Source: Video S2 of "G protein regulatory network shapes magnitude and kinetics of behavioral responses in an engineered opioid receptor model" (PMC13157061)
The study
The authors use C. elegans carrying a transgene for the mammalian (mouse) mu-opioid receptor in all neurons ("tgMOR") and measure swimming in liquid to ask how G proteins and their RGS regulators shape behavioural responses to opioids.

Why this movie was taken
It is an example of a young adult tgMOR animal, with no other mutation named, 10 min after 80 µM fentanyl was applied; a companion movie shows vehicle treatment. The animal is in liquid in a round well (the lid of a 96-well plate), and during the clip it is touched with a cat whisker. Single panel, colour transmitted-light view through a stereoscope; no fluorescent marker is imaged. The printed text gives genotype, drug, dose and time after application. The clip is described as 15 s long (452 frames); no running clock or scale bar is visible in the frames checked. Methods mention four animals per well for movies, but one is visible in the first and last frames.

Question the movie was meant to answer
How does a tgMOR animal move in liquid after fentanyl, and what, if anything, does it do when touched?

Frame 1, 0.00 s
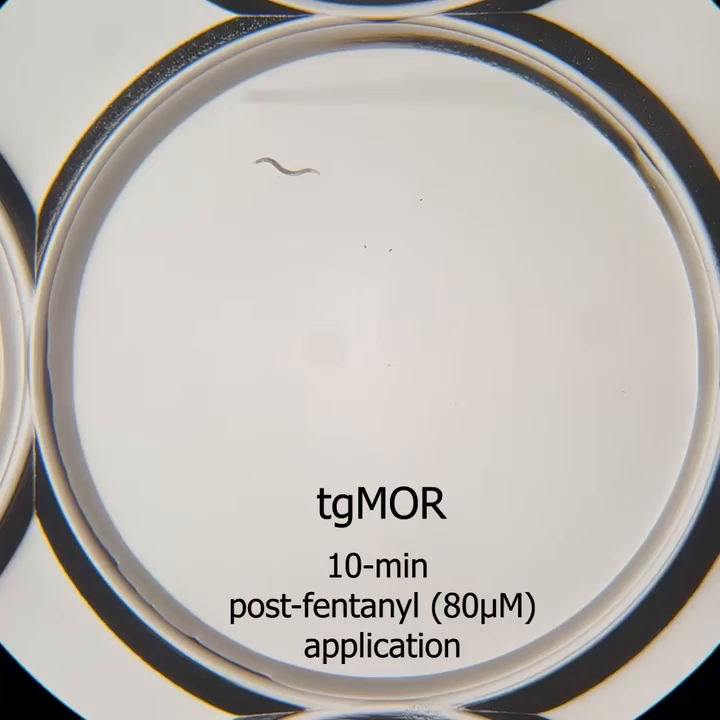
The system is a young adult C. elegans in liquid, its nervous system carrying a mouse mu-opioid receptor in every neuron. Normally, cholinergic motor neurons contract body-wall muscle on one side while GABAergic neurons relax the opposite side. In other work, untreated adults in liquid swim by alternating deep, C-shaped bends at roughly two per second. Touch enters through mechanosensory neurons, which drive command interneurons for forward or backward escape. The mammalian receptor couples to Gi/o proteins; in worms the Go alpha subunit GOA-1 is known to restrain transmitter release, and RGS proteins speed G-protein shut-off. Fentanyl should therefore engage this brake across the nervous system, though which neurons matter cannot be seen here.

Ten minutes into fentanyl, the animal holds a shallow S-shape, with gentle bends in opposite directions along the body rather than one deep C. That posture fits reduced swimming, but a single frame cannot separate a paused worm from one caught mid-stroke. The body is neither limp and straight nor tightly coiled, so some muscle tone probably remains. The blurred shadow nearby may be the whisker, not touching the worm. Touch will test whether a quiet animal can still sense and move, separating suppressed swimming drive from outright paralysis.

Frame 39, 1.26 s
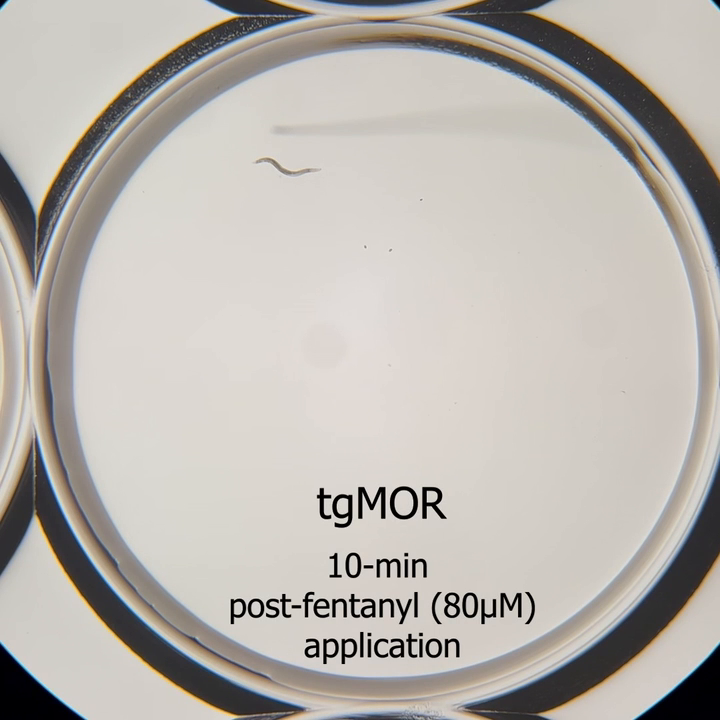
The animal's swimming rhythm is off: for over a second, time enough for about two full strokes at a typical untreated rate, its midbody holds the same shallow S and it does not travel. This settles the earlier uncertainty: the worm is paused, not caught mid-stroke. The still posture suggests that no alternating wave of excitation is reaching the body-wall muscles, as expected if receptor-driven Go signalling is damping transmitter release, though the frames do not show where the block lies.

The paralysis is not complete. The head can be recognised by its pale pharyngeal region, about the last 15% of the body, which meets the dark gut sharply; at the other end the gut runs almost into a fine tail spike. This head, hooked at first, unbends by about 20°, fastest in the first half second and still slowly straightening at 1.26 s, while the rest holds still. Local muscle activity is the likely cause, since a current should also have shifted the body. Separate head motor circuits may therefore retain some activity. The whisker approaches without visible contact, so this is not a touch response.

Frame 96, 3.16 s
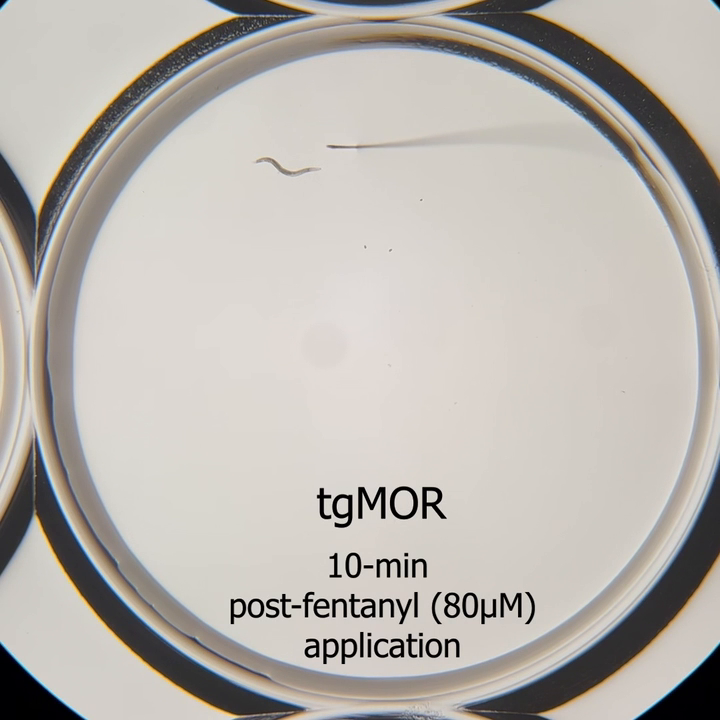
The animal's body stays quiescent: its bends neither travel nor switch sides, and it does not drift. The pause now exceeds three seconds, about six strokes at a typical untreated rate.

The head, however, is still slowly active. It goes on straightening until about 2.2 s, then reverses and bends back by roughly 15° by 3.1 s, while the tail and midbody hold their position. A two-way movement confined to the head, with no contact and no body displacement, is hard to explain by a current and points to weak motor drive to head muscles. It is far slower and shallower than a swimming stroke and does not spread backward. The steadily curved body could mean low, balanced muscle tone or simply a slack body with nothing pushing it; the frames cannot separate these. Untreated worms also rest between swimming bouts, but in other work they then hold a sharply bent posture (PMC7478975), unlike this shallow S, so fentanyl-driven Go signalling remains the likelier cause.

The whisker comes into focus and has probably entered the liquid, yet it is still short of the head. With no contact seen, the touch circuit remains untested.

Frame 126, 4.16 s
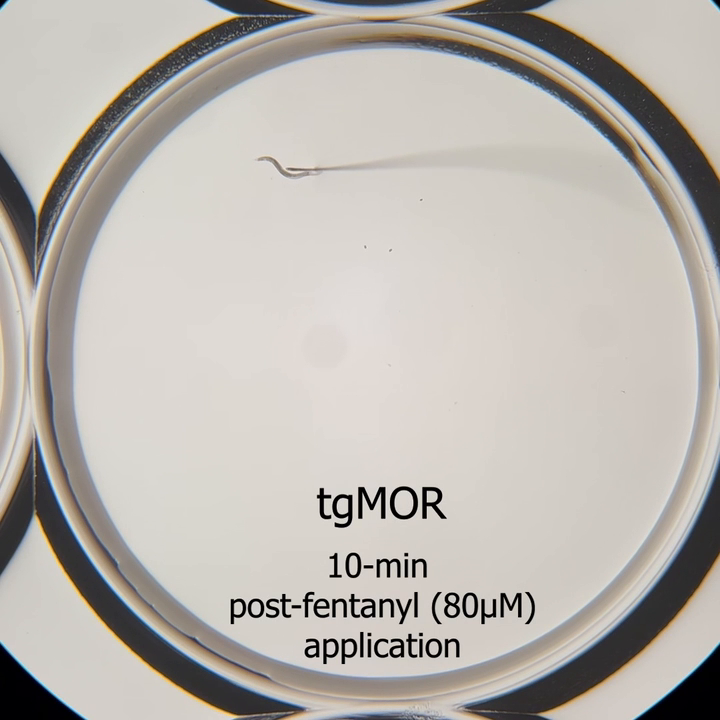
The worm's touch circuit is now probably being tested for the first time. From about 3.9 s the whisker comes to lie along the anterior half of the body, and the worm tilts slightly, with that half pushed away from the whisker and the tail end swinging the other way. A slack or weakly braced body pivoting under a push would do this, so the movement is probably passive rather than an escape.

Gentle touch to the front half is known to excite the ALM and AVM neurons, which drive reversal, whereas PLM in the rear drives forward movement. Because the contacted half carries the pale pharyngeal region, the anterior set is the one probably engaged here, and a reversal would be the expected escape. The body keeps its S-shape and no bend switches sides, so no swimming stroke has begun. Contact has lasted only about a quarter of a second, though, too short to call the worm unresponsive or to tell blocked sensation from blocked motor output.

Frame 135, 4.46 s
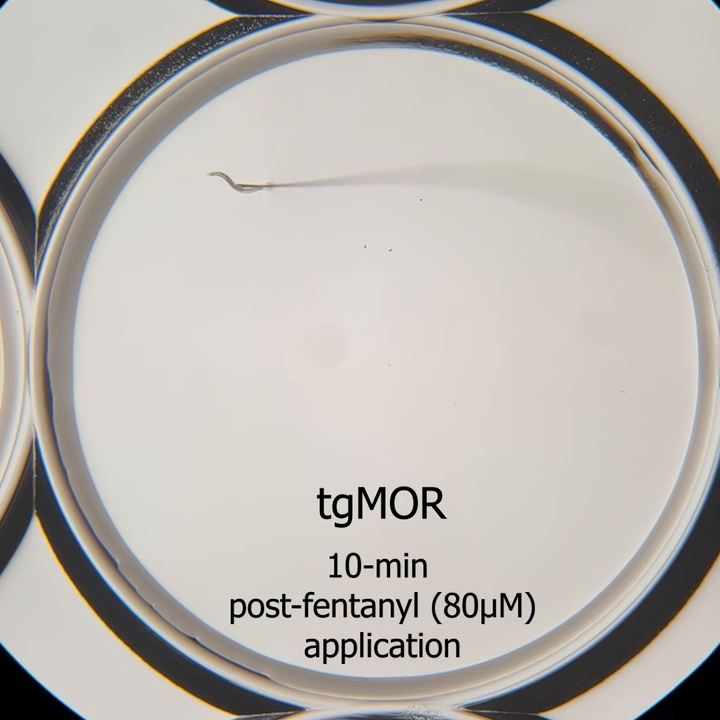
The worm is now being carried by the whisker rather than escaping it. The whisker tip is pushed along the anterior half into the midbody, and the animal shifts by about two-thirds of a body length in about 0.3 s, in step with the tip, slowing as the tip slows. C. elegans swims several times slower than that, and this worm makes no propulsive bend, so its own muscles cannot explain the travel. The shared motion also makes contact, only probable before, nearly certain.

The body keeps its S-shape while being shoved, so it is not simply floppy. Residual muscle tone could hold the curve, but so could the pressurised body and elastic cuticle.

After more than half a second of contact, no reversal or forward stroke has appeared. Touched worms usually react within about a second, so a delayed response remains possible. If none comes, fentanyl-driven Go signalling could be acting on touch neurons, command interneurons or motor neurons; these frames cannot say which.

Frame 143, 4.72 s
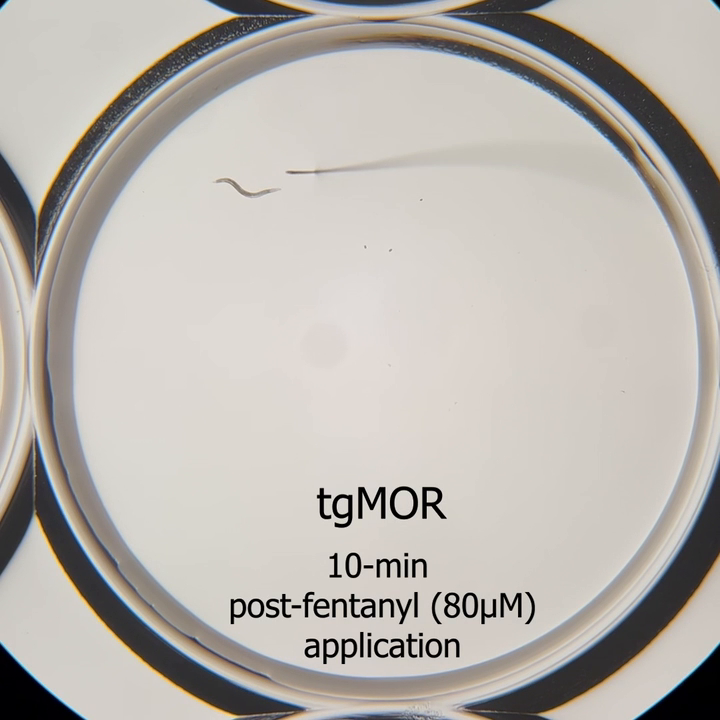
The worm's motor system still produces no escape, even though the stimulus has been delivered and removed. The whisker slides back along the anterior half and clears the head by about 4.7 s, ending roughly 0.7 s of probable contact. Since 4.46 s the worm shifts only about an eighth of a body length, first with the whisker's sideways movement and then slightly along its retreat, and it does not keep travelling once freed. At this scale water drag stops a passive body almost at once, so this supports the earlier reading that the whisker had carried it.

The S-shape is essentially unchanged after release, with no bend deepening, switching sides or travelling. The touch therefore has not restarted the swimming rhythm so far. This makes a simple spontaneous pause less likely, since such a push would probably rouse a pausing worm, but a delayed response is still possible. Silent touch neurons and suppressed motor output would look the same here.

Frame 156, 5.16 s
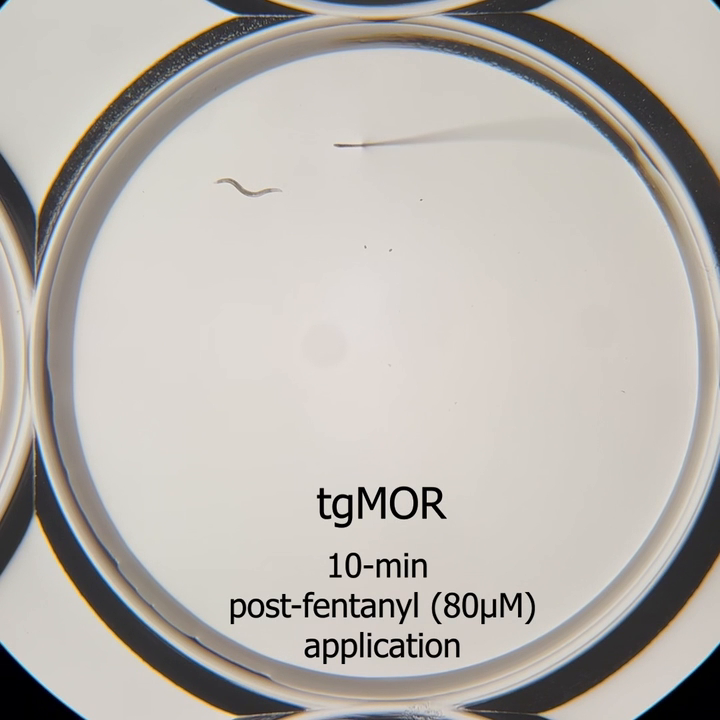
The worm's touch-escape circuit still has not produced a swimming stroke. About 1.2 s after probable first contact, and half a second after release, the animal keeps its S-shape and stays essentially in place while the whisker withdraws. Touched worms usually react within about a second, so a merely delayed escape is becoming less likely, though not excluded.

The head shows that the body is not completely silent. It pointed slightly toward the whisker's side at release, and since then it has turned the other way, its bend on the neck growing by roughly 10°, while the midbody holds its curve. The retreating whisker should draw fluid after it, not push the head away, so weak local muscle contraction is possible. Elastic recoil could explain a return to the angle held before contact, but the head has already bent beyond that. The movement resembles the slow head swing seen before any touch. It does not spread along the body as a propulsive wave, which fits residual head activity without a coordinated swimming rhythm.

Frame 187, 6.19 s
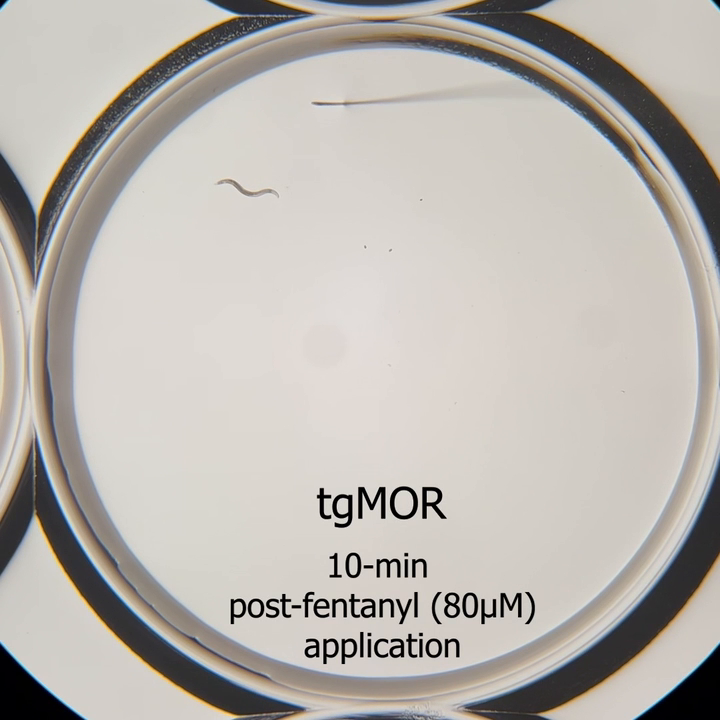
The worm shows weak motor activity in its head but still no escape. Over about a second the head bends gradually further, going from nearly flat to a clear hook of about 40° away from the whisker's side, while the midbody keeps its S and the animal stays in place. This continues the slight curl noted earlier and makes elastic recoil less likely: a shoved body in water should settle quickly, yet the bend is still growing about 1.5 s after release. The whisker is also well clear, moving away on the opposite side. Local body-wall muscle contraction is therefore the better explanation, so at least some muscle can still be driven.

The bend does not spread into a travelling wave. Head muscles have their own motor circuits, which may be less suppressed than those driving the body, but that remains a guess. More than two seconds after probable contact, a prompt touch escape has evidently failed. The curl could be a feeble late response, or the same slow head movement seen before touch.

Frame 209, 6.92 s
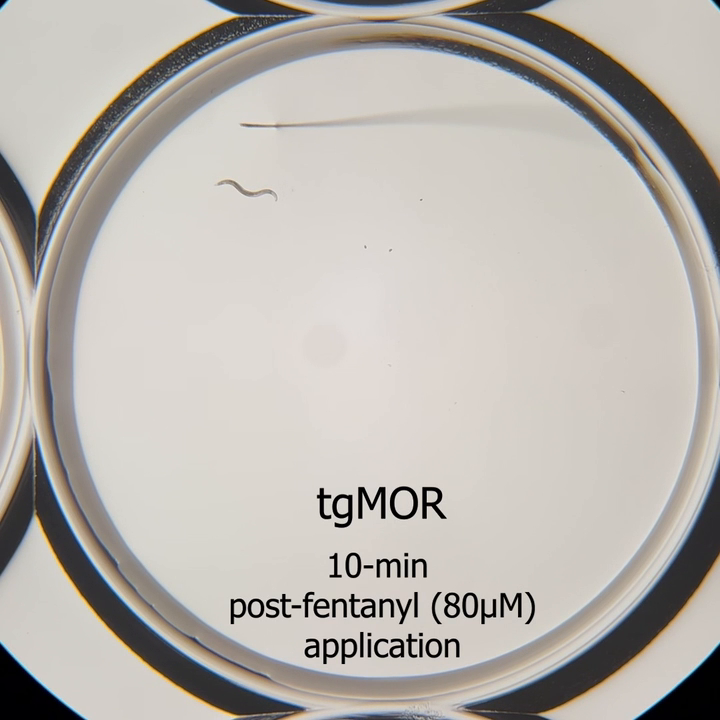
The worm's head contraction is still building, but its swimming rhythm remains off. The hook deepens gradually over this 0.7 s to about 55°, while the midbody and tail hold their curves and the animal stays in place. The continued one-way bending, now more than two seconds after release, strengthens the case for active muscle over recoil.

The pace is telling: an untreated swimmer typically reverses a full bend in about a quarter of a second, whereas this head has been curling the same way since just after release at 4.7 s. That would fit weak, slow excitation of a few head and neck muscles without the alternation that normally ends a bend, though fentanyl's site of action remains unknown. The hook involves the pale pharyngeal region and the neck just behind it; the gut-filled body behind does not follow, so the head bend is not being passed backward.

The whisker returns to within about three-quarters of a body length without contact, so the deepening hook is not a response to a second touch.

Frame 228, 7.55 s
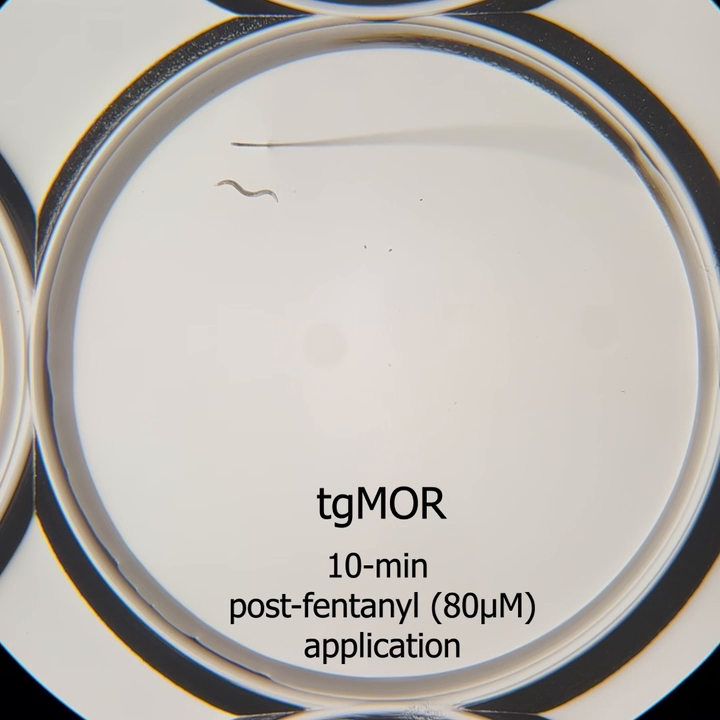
The worm's head contraction appears to have peaked and begun to ease. The hook, which had tightened until about 7 s and then held, opens slightly by the end of this interval, so the nose points more outward. The change is small but fits muscle that can relax as well as contract; fluid pushed by the approaching whisker is a less likely cause, because the rest of the body does not shift. The bend has not switched sides, so this is not yet an alternating stroke. Slow bending and easing over several seconds would fit weak motor output confined to the head, as in the slow swing before the first touch.

The midbody and tail keep their curves and the animal does not travel, so the swimming rhythm remains off. The whisker closes to about half a body length without contact, now nearer the tail half. Touch there would be expected to engage the PLM neurons and forward escape, a different pathway from that of the first, anterior touch.

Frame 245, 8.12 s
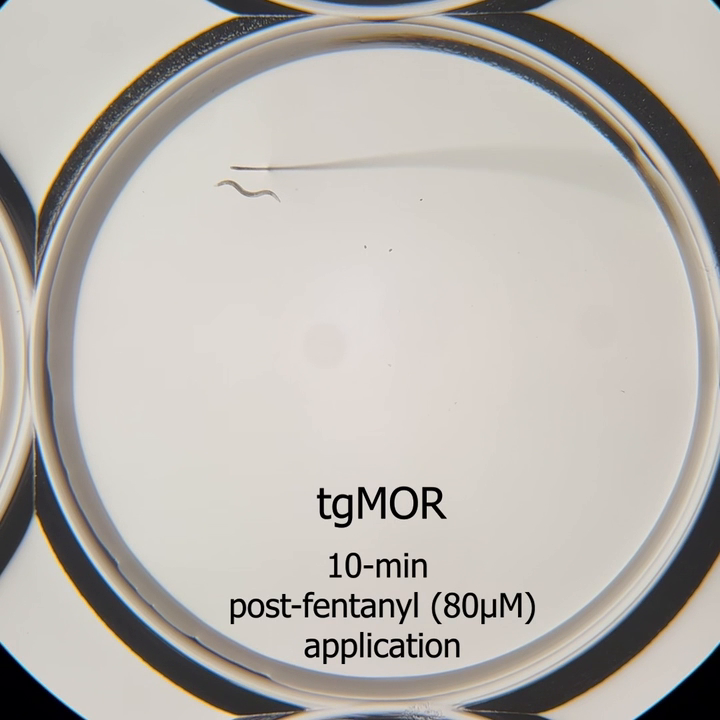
The worm's head contraction keeps relaxing. The hook opens by a further 12° or so over this half second, the nose swinging outward, while the midbody and tail hold their curves. This makes the easing suggested in the last note more secure. The head has now bent and partly unbent over about three seconds, roughly ten times slower than a swimming half-stroke in untreated animals. The muscles on the opposite side have not bent it the other way, so this could be fading excitation on one side and elastic return rather than active alternation. Either would fit weak motor drive under fentanyl.

The whisker comes within roughly a sixth of a body length of the midbody and tail half, then nearly stops, without visible contact. The rest of the body is not displaced, so fluid pushed by the whisker is an unlikely cause of the unbending, which also began before this close approach. The worm shows no avoidance, but the second touch has yet to come.

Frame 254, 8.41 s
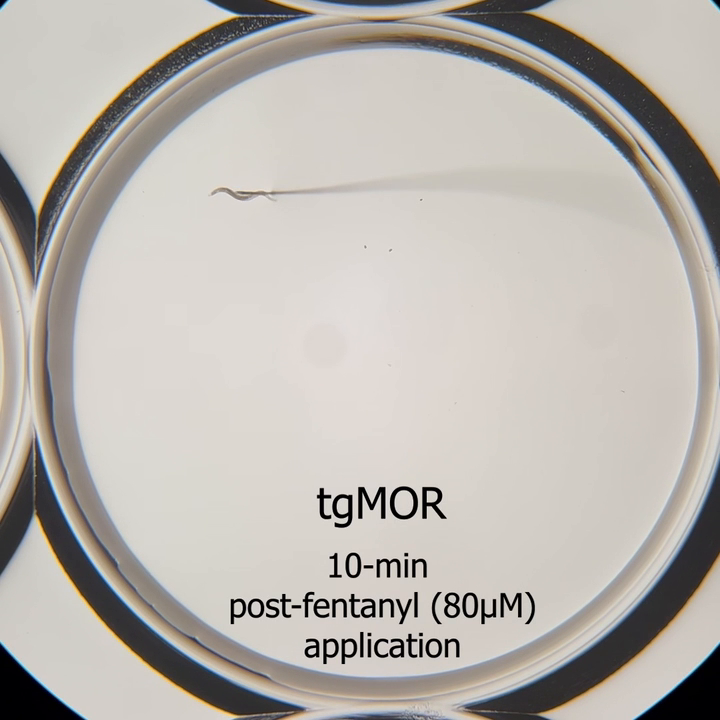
The worm's touch circuit is now probably being stimulated a second time. The animal lies still until the whisker crosses its body at about 8.3 s. Over the next tenth of a second it shifts by roughly a tenth of a body length and pivots slightly: the tail swings in the direction of the whisker's sweep, and the head moves a little the opposite way. Movement that begins with the overlap fits contact and a passive turn, as at the first touch, rather than propulsion by the worm's own muscles.

The whisker lies across the midbody and anterior half, not mainly the tail half as I had anticipated. ALM and AVM are again the likelier touch neurons, with reversal the expected escape. The body keeps its S-shape and no bend switches sides, but with only about 0.1 s since contact, it is too early to call this touch unanswered.

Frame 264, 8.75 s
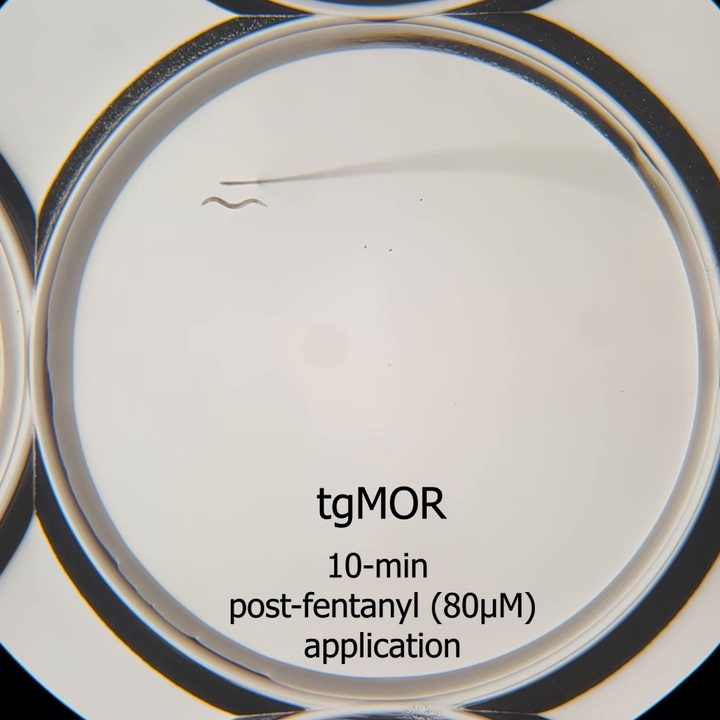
The worm again is moved by the whisker and makes no stroke of its own. While the whisker lies across its midbody and anterior half, the animal shifts sideways and slightly lengthwise, about a fifth of a body length. It stops as the whisker reverses and lifts clear at about 8.65 s, then holds its place. Movement that ends with the push is what drag would impose on a passive body, and this supports the reading of the second touch as real contact lasting roughly a third of a second.

The body emerges with its shallow, wavy posture intact; no bend deepens beyond its earlier range, switches sides or travels. The head, pressed a little straighter, springs back within about a tenth of a second to roughly the bend it had before contact, which could be elastic. The touch circuit has therefore been stimulated again without a visible motor answer so far, but only about 0.1 s has passed since release, so an escape could still come. In this clearer view the pale pharyngeal region at the touched end is plain, so ALM and AVM are the neurons most likely to have been engaged.

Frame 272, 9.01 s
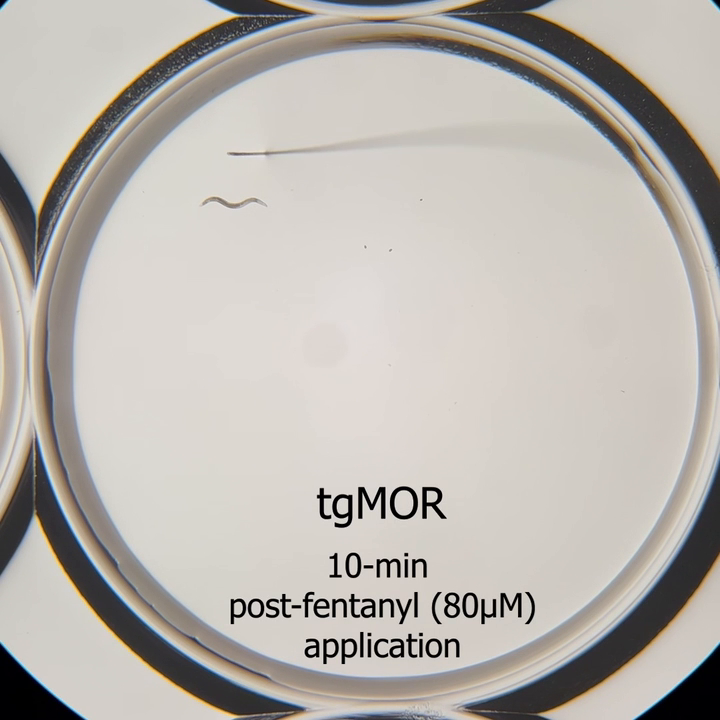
The worm's escape circuit still gives no visible output after the second touch. About 0.7 s after probable contact and 0.35 s after release, the animal holds its position and its shallow wave while the whisker withdraws to more than half a body length away. No body bend deepens, switches sides or travels. A prompt reversal or forward stroke would probably have begun by now, although a slower response is still possible.

The head has only closed by a few degrees since it sprang back, to about the bend it held before contact. After the first touch it began to curl almost as soon as the whisker left and kept going for over two seconds, so the next second or so is informative. A similar long curl would be compatible with a feeble touch response, meaning that some sensory signal gets through; but the head also swung both ways before any touch, so slow spontaneous activity could produce it too. For now, blocked sensation and suppressed motor output remain indistinguishable.

